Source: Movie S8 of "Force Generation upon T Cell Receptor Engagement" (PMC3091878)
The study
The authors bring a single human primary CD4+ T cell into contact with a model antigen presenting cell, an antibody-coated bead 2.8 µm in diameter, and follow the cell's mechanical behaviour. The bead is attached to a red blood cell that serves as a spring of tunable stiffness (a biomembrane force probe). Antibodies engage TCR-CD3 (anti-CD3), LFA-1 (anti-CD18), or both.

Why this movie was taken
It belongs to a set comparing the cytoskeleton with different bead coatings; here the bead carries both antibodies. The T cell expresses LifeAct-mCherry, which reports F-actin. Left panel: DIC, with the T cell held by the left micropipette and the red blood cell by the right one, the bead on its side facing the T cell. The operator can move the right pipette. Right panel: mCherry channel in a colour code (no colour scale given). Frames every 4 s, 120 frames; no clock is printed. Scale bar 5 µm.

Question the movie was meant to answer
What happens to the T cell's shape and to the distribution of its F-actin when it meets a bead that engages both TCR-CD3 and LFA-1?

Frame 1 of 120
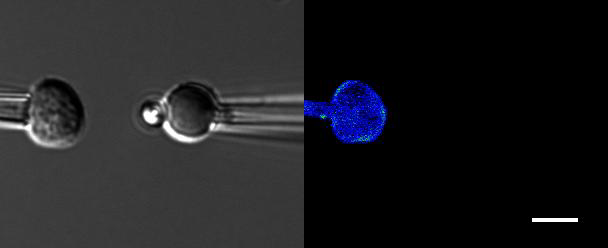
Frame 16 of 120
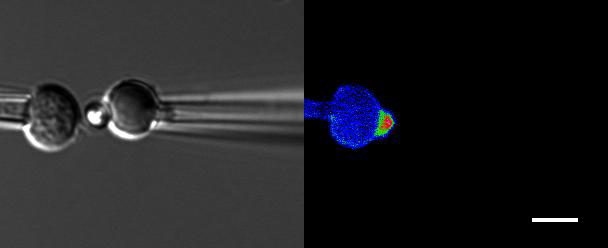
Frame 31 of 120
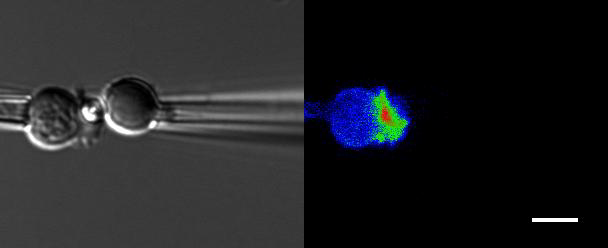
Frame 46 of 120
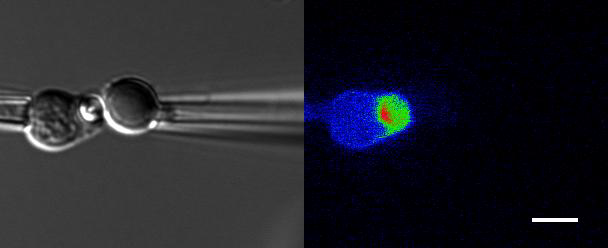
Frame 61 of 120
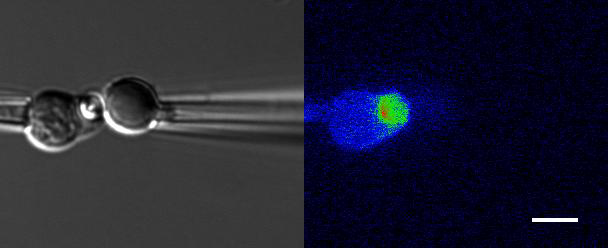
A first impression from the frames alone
The dense F-actin focus moves from the bead's flank to behind the bead and travels back with it as push turns to pull. Seen: in frames 14-24 the densest LifeAct sits off the bead's axis, by eye about 1 µm toward one flank, like a ram that slipped beside the bead. By frames 28-31 it lies almost behind the bead centre and it stays there. Over frames 24-35 it also retreats toward the cell body by roughly 0.6-0.7 µm, close to the bead travel already noted. The earlier notes describe dimming and fanning but not this move. Established: actin networks linked to receptors can flow rearward and carry ligand with them. Inference: the push-to-pull switch may be a change in where the dense network sits and how it couples to the bead. A network growing past the bead pushes it weakly, and a network seated behind it can drag it. The alternative is that the off-axis actin disassembled and a separate focus grew at the base.

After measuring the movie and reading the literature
Dense actin re-centres behind bead and retreats together
In one human T cell gripping an antibody-coated bead, the brightest patch of actin shifted about 1 µm from beside the bead's axis to directly behind it, while patch and bead moved back toward the cell together by about 0.75 µm; this single event cannot show whether the patch drags the bead.

The tests that would decide mechanism (actin speckles, inhibitors, more cells) cannot be run here. What follows is one push-to-pull event in one cell.

A T cell meeting a bead that engages TCR-CD3 and LFA-1 first pushes it, then draws it in. The first reader noticed that the densest F-actin moves from the bead's side to behind it. Measured frame by frame, that is right. The focus sits about 1.0 µm off the bead's axis at frame 19 and within 0.1 µm by frame 35. Along the axis, focus and bead retreat together, 0.63 and 0.58 µm over frames 24-35, nearly in step. Registration is good to 0.1-0.2 µm, body drift is much smaller and the right pipette does not move.

Two measurements narrow the claim. Only the dense core retreats: the centroid of all contact actin moves forward as the cup spreads, and the retreat is lost when the 300 brightest pixels are used. And the core is already about 1 µm behind the bead centre during the push, so it does not slip past the bead; it swings sideways around the bead's rear. During the swing, protrusions appear on the opposite flank and actin signal rises there. The simplest reading, an inference, is a one-sided protrusion maturing into a symmetric cup.

Flow or replacement? One peak slides, never two, ahead of a fade-and-regrow prediction. Yet the patch dims, and mixing early and late images fits better than shifting the early one. Broad foci can merge, and the display is clipped in frames 17-24. Unsettled.

The causal idea is weak. Re-centring reaches its midpoint about 7 s before the bead's retreat, but the bead's first dip, at frame 18, comes while the offset is still growing. In the one anti-CD3 cell (S6), a new base focus appears by frame 21-22, with two peaks at 21, while the tip still advances strongly to frame 30 and slowly to 41; its pipette was not tracked. The anti-CD18 cell (S7) has no contact focus. So 0 of 2 other LifeAct movies show the move, neither with this coating.

The paper reports the push-pull sequence and a dense actin tube, leaves the inversion unexplained and does not report the focus position. Beads moving rearward at actin's speed, pulling at cup bases and push-then-inward uptake are known. This is a real detail of a known kind.

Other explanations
1. Fade-and-regrow only, about 25%. FOR: signal at the new site rises (2.33 to 3.18, frames 20-35) as the old falls; the two-image mixture fits better than rigid shift from frame 24 on; S6 does this, with two peaks of 3.71 at frame 21. AGAINST: no double peak here; observed peak runs ahead of the mixture's prediction (frame 29: 80.8, 115.5 against 84.4, 119.3). Broad foci 1 µm apart could merge, so not excluded.
2. Seating behind the bead causes the push-to-pull switch (first reader), about 10%. FOR: lateral re-centring leads bead retreat by about 7 s in 1 of 1 event. AGAINST: the focus is already about 1 µm behind the bead centre during the push; the bead's first dip comes while the offset is growing; in S6 dense actin is at the base from frame 22 while the tip goes on from 131 to 173 px by frame 30 and 188 by 41. S6's right pipette was not tracked, so its operator may help that advance, and S6 has another coating.
3. Passive carrying: cortical tension, adhesion or red cell recoil moves bead and attached actin. Recoil cannot explain stretch beyond the starting length; the rest cannot be separated from the best reading.
4. Registration, drift or colour artefact, under 3%: errors 0.1-0.2 µm against 0.8-1.0 µm.

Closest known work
Nearest: PMC5299216 (opened): beads attached to fibroblast lamellipodia move back at the same velocity as labelled actin (46 and 51 nm/s). Same: bead and actin move rearward together. Differs: flat lamellipodium, poly-lysine bead. Left as new: a side-to-behind move of the dense core around push-to-pull reversal in 1 T cell.
PMC3091878 (source, opened): same cell and push-pull sequence; focus position not analysed.
PMC3029235 (opened): neutrophils push zymosan out then take it in; inward speed about 33 nm/s, attributed mainly to cortical tension. Does not follow an actin focus.
PMC8585483 (opened): macrophage cups with pulling forces at the cup base at early stages. No T cell push-pull switch.
PMC5778112 (opened): centripetal actin flow in T cells, 85-95 nm/s in Jurkat on anti-CD3, slowed by integrin engagement. Flat surface, no bead.
PMC2912367 (abstract only): retrograde actin flow at patterned T cell synapses.

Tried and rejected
Fixed-focus hypothesis: rejected, body drift far smaller than the move. Panel misregistration: rejected from late cup and ring. Operator motion in this movie: rejected, right pipette tip steady. Rigid translation of the early patch: poor fit after the first frames. Two fixed images mixing: fits better but misses intermediate peak positions, so not rejected outright. Retreat of contact actin as a whole: rejected, the overall centroid moves forward. "Ram past the bead": not supported, densest actin is always behind the bead centre. S6 as replicate: rejected, two peaks and a jump. S7: contact sector no brighter than other rim. Left-pipette template tracking hit its search edge and was not used; phase correlation replaced it.

